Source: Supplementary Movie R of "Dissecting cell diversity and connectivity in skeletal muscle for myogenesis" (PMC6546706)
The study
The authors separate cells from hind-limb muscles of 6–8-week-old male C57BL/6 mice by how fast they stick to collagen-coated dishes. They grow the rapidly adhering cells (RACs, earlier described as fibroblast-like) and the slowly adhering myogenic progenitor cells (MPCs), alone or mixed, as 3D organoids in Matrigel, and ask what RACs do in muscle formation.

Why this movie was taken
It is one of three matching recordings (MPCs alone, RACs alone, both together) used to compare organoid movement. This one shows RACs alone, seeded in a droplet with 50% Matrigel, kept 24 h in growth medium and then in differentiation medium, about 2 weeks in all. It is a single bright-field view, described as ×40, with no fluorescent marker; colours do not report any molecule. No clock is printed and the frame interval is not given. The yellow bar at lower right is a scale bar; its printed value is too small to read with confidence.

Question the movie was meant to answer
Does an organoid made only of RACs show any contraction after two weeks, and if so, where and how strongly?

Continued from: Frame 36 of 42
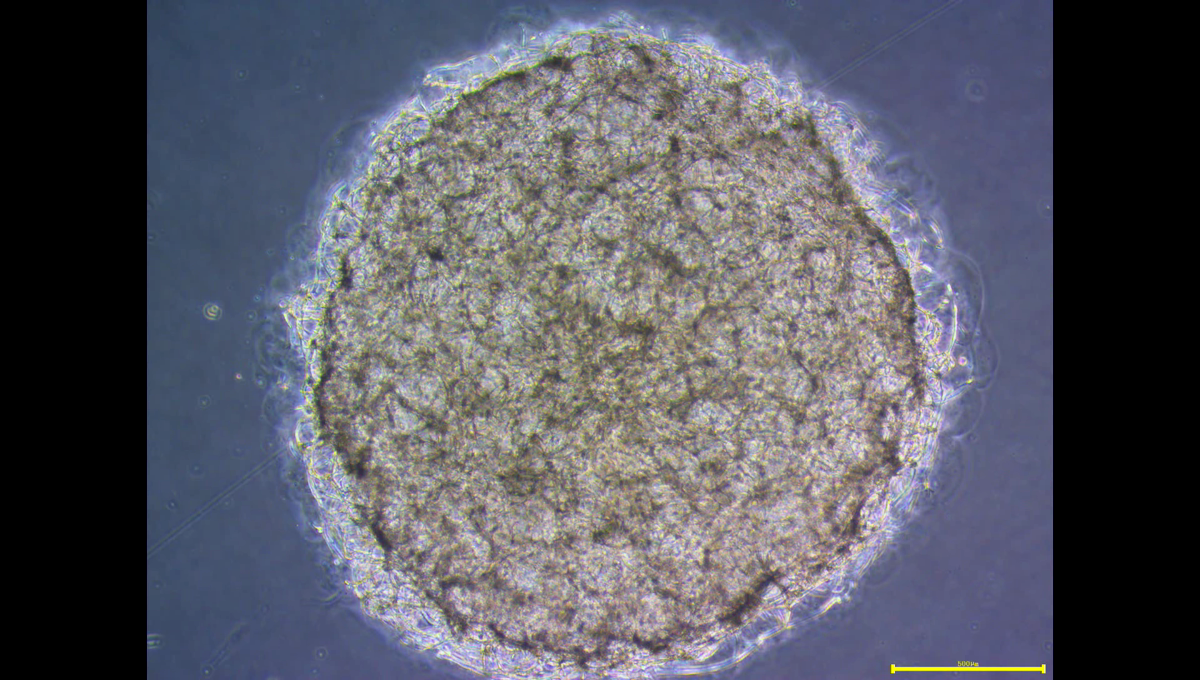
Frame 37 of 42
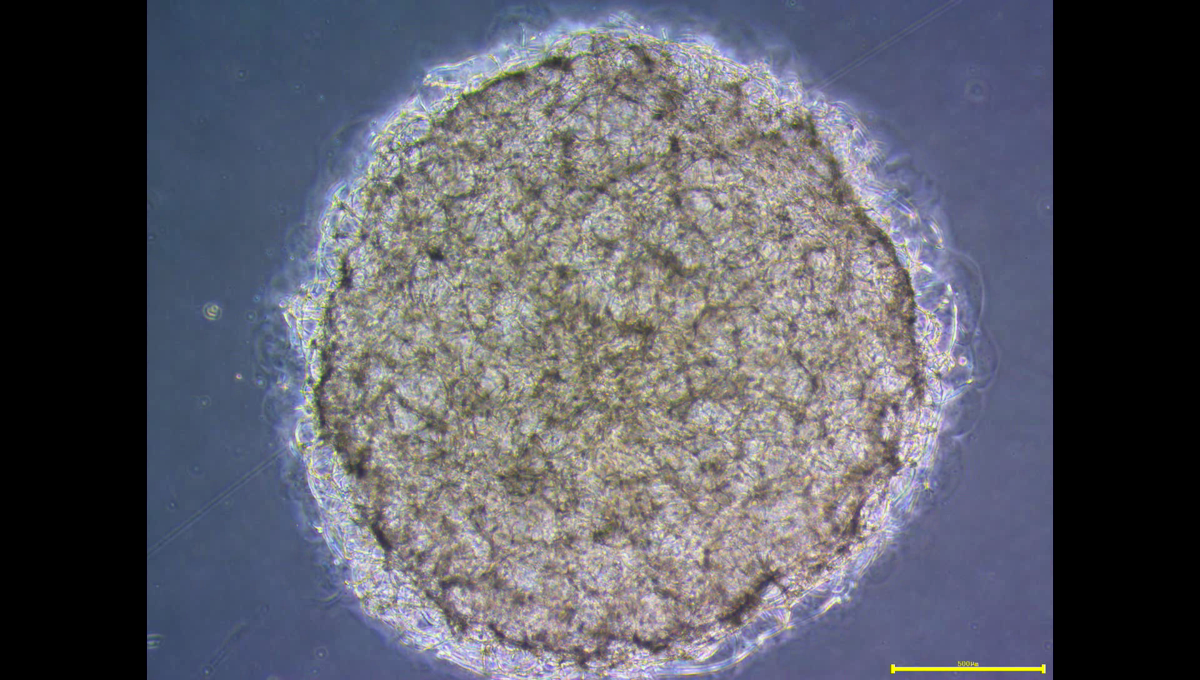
The RAC organoid stays at rest over this single step, with no cell group shortening or recoiling. Along the flank with the small wedge, the slender cells that cross the border toward the dark rim keep their angles and attachments. The isolated dense knot deeper inside also keeps its distance from the rim. Because these crossing cells run roughly radially, they would be sensitive to an inward pull from the core, which the circumferential bundles watched earlier would show less directly. Neither direction shows any shortening, so the core is not visibly drawing on its margin.

This adds one more quiet interval without changing the balance: a mainly stromal tissue, probably holding steady tension, with any myotubes silent, immature or too weak to move their surroundings visibly at this scale.

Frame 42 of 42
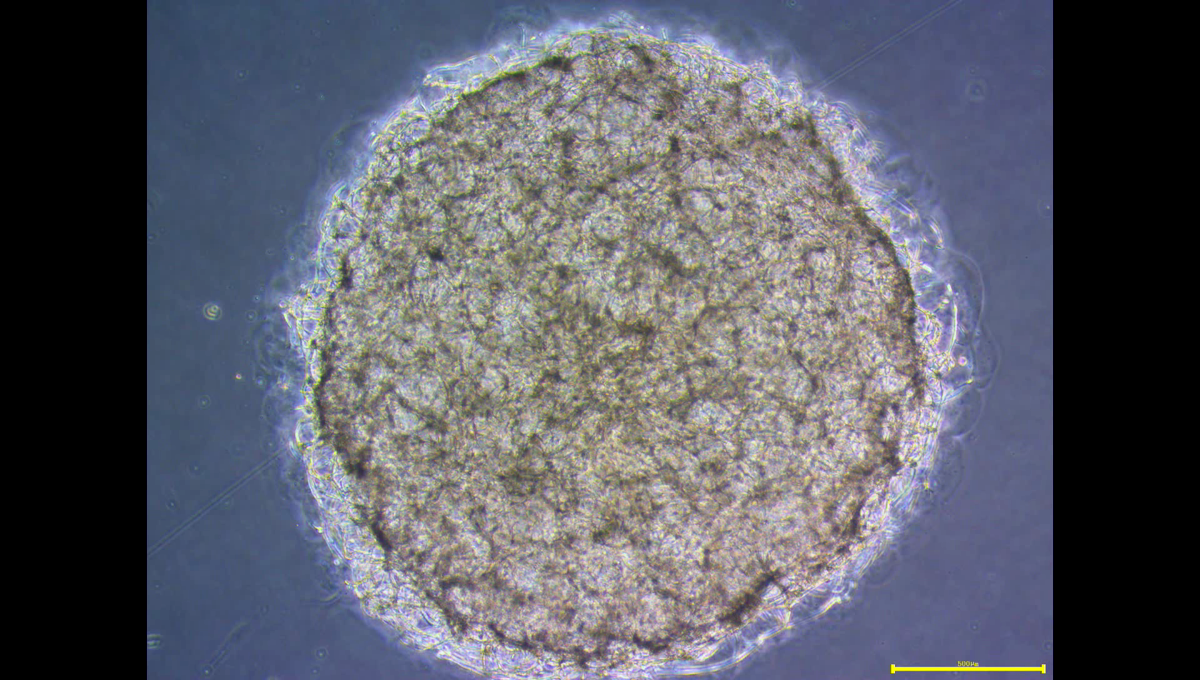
The RAC organoid ends the recording as it began, with no visible twitch, recoil or slow tightening in this last interval. The wedge of slender cells, the narrow border neck and the dark rim keep their spacing against the settled particles and the scratch on the dish, so neither the margin nor the core is pulling visibly.

For the question asked, this organoid shows no detectable contraction in any region: almost everywhere, patches of tissue stay within about half a micrometre of their place. The matching mixed recording, at the same scale, shows neighbouring patches shifting in different directions by about 4 µm and in places up to 9 µm, so contraction of that kind would have been seen here. The simplest explanation is that two weeks in Matrigel let RACs build a dense, cohesive tissue, but not enough mature, active myotubes to move it. A mainly stromal identity fits, though no marker confirms it, and the steady tension I proposed was never measured. Submicrometre movements, single thin cells shortening alone, or rare twitches falling between frames could still be missed.

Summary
RACs alone have built a dense, cohesive tissue about 2.2 mm wide. A meshwork of thin cells fills the body, a dark, broken rim bounds it, and slender cells form a looser border running mostly along the circumference. Such cells probably remodelled the Matrigel over the two weeks of culture and may hold it under steady actomyosin tension, though this recording shows neither the assembly nor the force. A twitch would need myotubes with working sarcomeres, and would pull neighbouring cells and matrix together before they sprang back.

No such event appears in any of the 42 frames. Within each stretch of the recording nearly all patches of tissue stay within about half a micrometre of their place, and the rim, interior knots, bridging border cells and outer lobes keep their spacing. The width changes by far less than 0.1%, too little to tell from small focus or magnification drift. Cells do not visibly crawl or withdraw processes. With no clock or frame interval, elapsed time is unknown; the stillness probably spans only seconds to minutes.

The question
No: this RAC-only organoid shows no detectable contraction in the core, rim or border, so there is no site or strength to report. The mixed MPC–RAC recording, at the same scale, makes a useful contrast: its neighbouring patches shift in different directions by about 4 µm, and up to 9 µm in places, while a particle outside stays put. The MPC-only recording moves by about 1–2 µm, mostly as a broad shared shift that could partly be whole-field movement.

The movie answers clearly for visible, tissue-scale contraction in this organoid, but only partly for contractile ability. Single thin cells shortening alone, rare events or movements between frames could be missed, and nothing stimulated the cells. In cultured mouse muscle, isolated myotube contractions were seen from days 4–7 (PMC6190753), so two weeks should have been long enough for ready myogenic cells. Rapidly adhering fractions can nevertheless contain myoblasts (PMC3240661), so the movie cannot show whether RACs lack myotubes or hold silent ones; one organoid cannot represent all.

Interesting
First, the tissue has two zones: a dense core and a border of circumferential cells. Core compaction may create tangential tension that aligns outer cells, or cells may simply follow the droplet's edge. The pattern is clear, its cause uncertain. Laser cutting of the border, and blebbistatin during formation, would test tension.

Second, the core is brighter than its rim, so light still passes through its full depth at the centre. The organoid is probably a flattened disc, perhaps with a thickened edge, which would help nutrients reach the cells. A cell-poor centre is also possible: fibroblasts in contracted collagen gels can gather at the surface around a nearly cell-free core (PMC5001707). I am moderately confident of the disc. Optical sections, nuclear staining and hypoxia or death markers would decide.

Third, the meshwork holds clearer patches between dense strands. RACs may have bundled matrix into strands by traction, or local fate may differ, since fibro-adipogenic progenitors of muscle can become fibroblasts or adipocytes (PMC8651418). I am unsure. Collagen imaging with PDGFRα, perilipin and myosin heavy-chain staining would distinguish these, and also reveal any silent myotubes.

